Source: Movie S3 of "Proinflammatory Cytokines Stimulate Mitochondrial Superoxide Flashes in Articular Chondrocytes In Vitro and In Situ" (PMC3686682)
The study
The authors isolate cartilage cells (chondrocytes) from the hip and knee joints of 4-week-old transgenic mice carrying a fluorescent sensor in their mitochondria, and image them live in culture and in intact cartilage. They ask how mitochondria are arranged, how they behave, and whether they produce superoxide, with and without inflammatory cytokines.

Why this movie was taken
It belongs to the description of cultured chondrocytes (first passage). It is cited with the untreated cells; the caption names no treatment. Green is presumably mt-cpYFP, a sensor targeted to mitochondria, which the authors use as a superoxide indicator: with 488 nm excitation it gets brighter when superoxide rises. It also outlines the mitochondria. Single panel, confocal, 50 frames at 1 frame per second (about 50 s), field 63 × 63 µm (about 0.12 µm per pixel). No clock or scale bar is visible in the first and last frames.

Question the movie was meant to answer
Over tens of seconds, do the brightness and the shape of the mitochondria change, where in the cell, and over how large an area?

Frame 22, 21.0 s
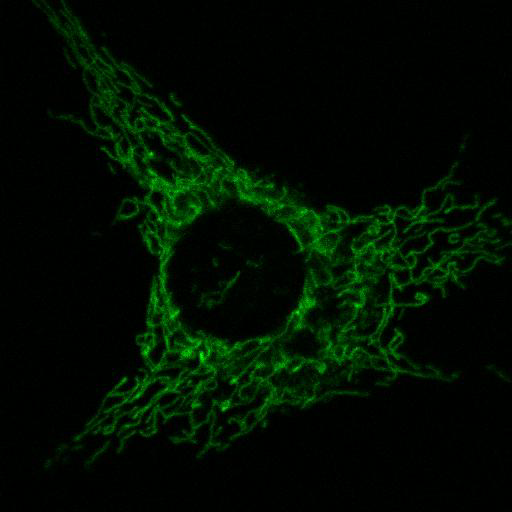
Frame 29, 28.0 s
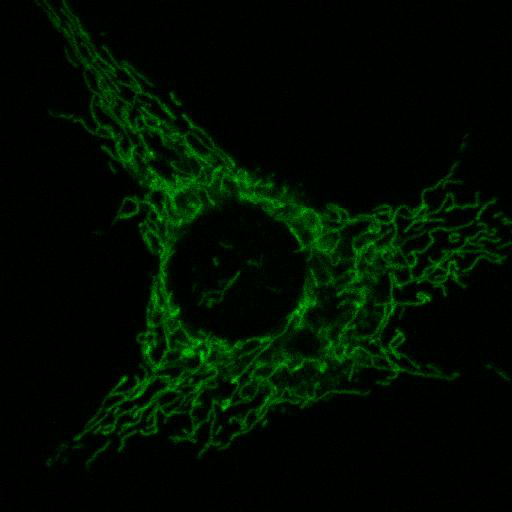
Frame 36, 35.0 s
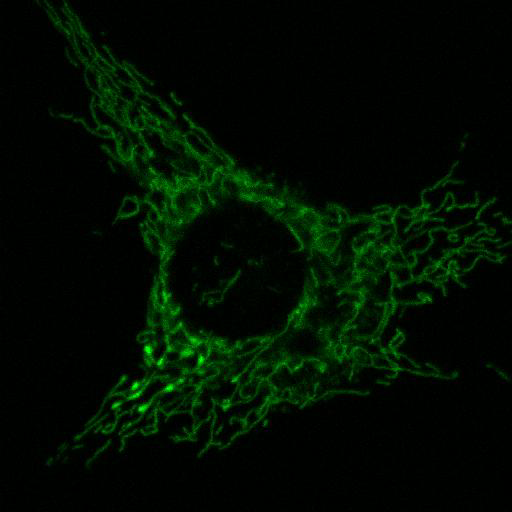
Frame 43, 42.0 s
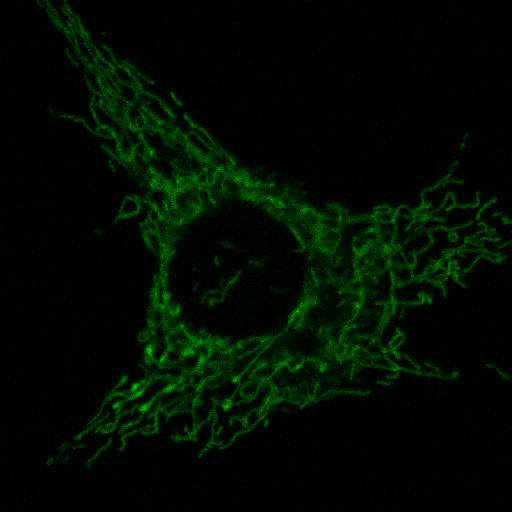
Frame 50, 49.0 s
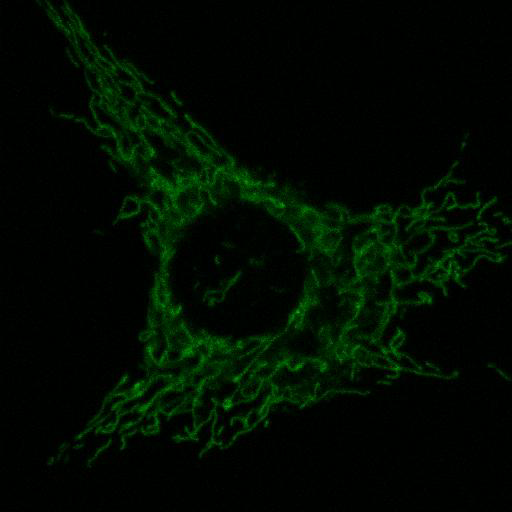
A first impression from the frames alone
Several separate-looking mitochondria flash together, with silent filaments between them. Seen in frames: nothing in this patch stands out at 32 s, but by 33 s several filaments are bright at once. Dim filaments lie between them, and the rest of the network does not change. Earlier notes put the patch at about 15 µm long and 2-4% of the network. Established: one continuous matrix or inner membrane can flash as a unit, and flashes can pass between touching mitochondria. Inference: the firing set is either one hidden connected unit, a group of electrically coupled organelles, or organelles sharing a local trigger such as calcium or an ER contact. The interspersed silent members argue against a freely diffusing trigger acting on every mitochondrion within reach, unless those members differ in sensitivity.

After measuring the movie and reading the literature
Many mitochondrial threads flash together, neighbours stay dark
In one event in one cartilage cell, a patch of mitochondrial threads lit up within the same one-second frame while threads between them stayed dark, then drew up into bright beads and faded over about ten seconds; the paper already shows this movie as a mitochondrial network flashing and swelling, and the pictures alone cannot prove that the threads are joined.

A mitoflash is a sudden brightening of matrix-targeted cpYFP, usually in one mitochondrion and coupled to loss of membrane potential. The first reader saw several apparently separate threads flash together with unlit threads between them.

What is seen, in one event in one cell. The patch is flat in frame 33 and bright in frame 34, when 1,479 pixels cross a threshold that earlier steps exceeded by 0-68 pixels. All 7 strands large enough to measure leave baseline in that frame. The lit pixels reach 1.52 times baseline and return to 1.01 by frame 50. The silent threads are real in this plane: 0 of 9 segments inside the patch rose by more than 10%. Drift, bleaching, saturation and repeated frames do not explain it.

In frame 34 the signal runs along threads. A second later the threads draw up into beads: signal where beads form doubles, while the segments between fall back to baseline. Summed light rises by about a quarter, so this is more than a change of shape. Some of the separateness in frames 35-38 is therefore produced by the beading.

What is not shown: that the pieces are joined. Signal across gaps looked raised against remote silent filaments (8 of 15 gaps above the 95th percentile), but against pixels equally far from a lit piece, 0 of 15 gaps stood out. Blur explains the first result, and the second test is too weak at short gaps to disprove joining. Coupling, continuous or by contact, remains my preferred inference because of the shared onset and the unaffected neighbours. A selective local trigger remains possible. No front was detected, but 1 frame/s cannot resolve one. Calcium, potential and depth were not recorded in this file.

The event is rare here: 0 of 3 other flash movies have a many-piece flash with the same detector, which does find the flash the authors mark with an arrow in S2.

The paper made this point itself. It cites this movie for spatially extended flashes with bead-shaped swelling, infers functional networks, and writes 'presumably interconnected'; my test does not remove that 'presumably'. Others report flashes spreading between contiguous mitochondria without matrix exchange, with non-flashing neighbours, and flash area following network fusion. What is left is a size, about 35 um2 or 4% of the network, and a count of silent neighbours. The finding is real, already in the source paper, and of low novelty.

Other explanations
1. Local selective trigger (calcium or ROS microdomain, ER contact) acting on unconnected mitochondria: about 17%. For: pieces lie close together; no joining was demonstrated; 1 frame/s hides order. Against: 0 of 9 intermingled silent segments respond, so targets would have to differ in sensitivity or contact. Untested: no calcium channel.
2. A freely diffusing trigger hitting everything in reach: about 2%; the same 0 of 9 argues against it.
3. Fast wave along or between mitochondria: a way of spreading within the best explanation or rival 1, not excluded. No trend of frame-34 level with position (9 cores), low power.
4. Independent flashes coinciding: about 1%. Seven strands start in one frame, with no other event in 50 frames. Inference, no formal probability computed.
5. Focus, movement or beading alone: about 2%. Threads brighten in frame 34 before condensing and summed light rises 23-27%, with neighbours flat.
Remaining 3%: something else.

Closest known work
Nearest: PMC3686682 (source; opened). Same event and same reading (synchronous flash of presumably interconnected threads, with bead-like swelling). Left over: size, and the silent-neighbour count, from one event.
PMC3981180 (opened by passages). HeLa, pH probe: flashes from single mitochondria to large clusters; flash areas about 3-fold larger than matrix-paGFP areas, so they spread between contiguous mitochondria without matrix exchange; about 50% of mitochondria adjacent to a flashing unit hyperpolarise without matrix pH change, i.e. non-flashing neighbours are already in print.
PMC5020656 (opened by passages). mt-cpYFP: punctiform, tubular and reticular flashes (0.68, 2.41, 4.10 um2 in NRK cells); whole-network flashes (166 um2) with Drp1 inhibited. My 35 um2 uses a different threshold.
PMC13627768 (opened by passages). Review of reversible mitochondrial pearling; relevant to the beading.
PMC2946926 (not opened; abstract opening). Coherent arrays in skeletal muscle.

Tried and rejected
My first draft said the lit pieces form two branched trees joined by short bridges. Withdrawn: the blur-matched control supports 0 of 15 bridges. Even the earlier path test left the pair of pieces 1-2 separate (gap 2-3 at 0.007) and one short gap, 18-19 at 0.112, below its 95th percentile of 0.120.
Bead counting failed: labelling merged regions, and local maxima gave 15-20 in the patch even late, with 9-11 false ones outside; no bead number or spacing is claimed.
Max-over-median flash map: many false areas from moving mitochondria; replaced by the detector of a check.
Piece number depends on threshold, 9-16. Firing order: unresolved at 1 frame/s; no trend in 9 cores.

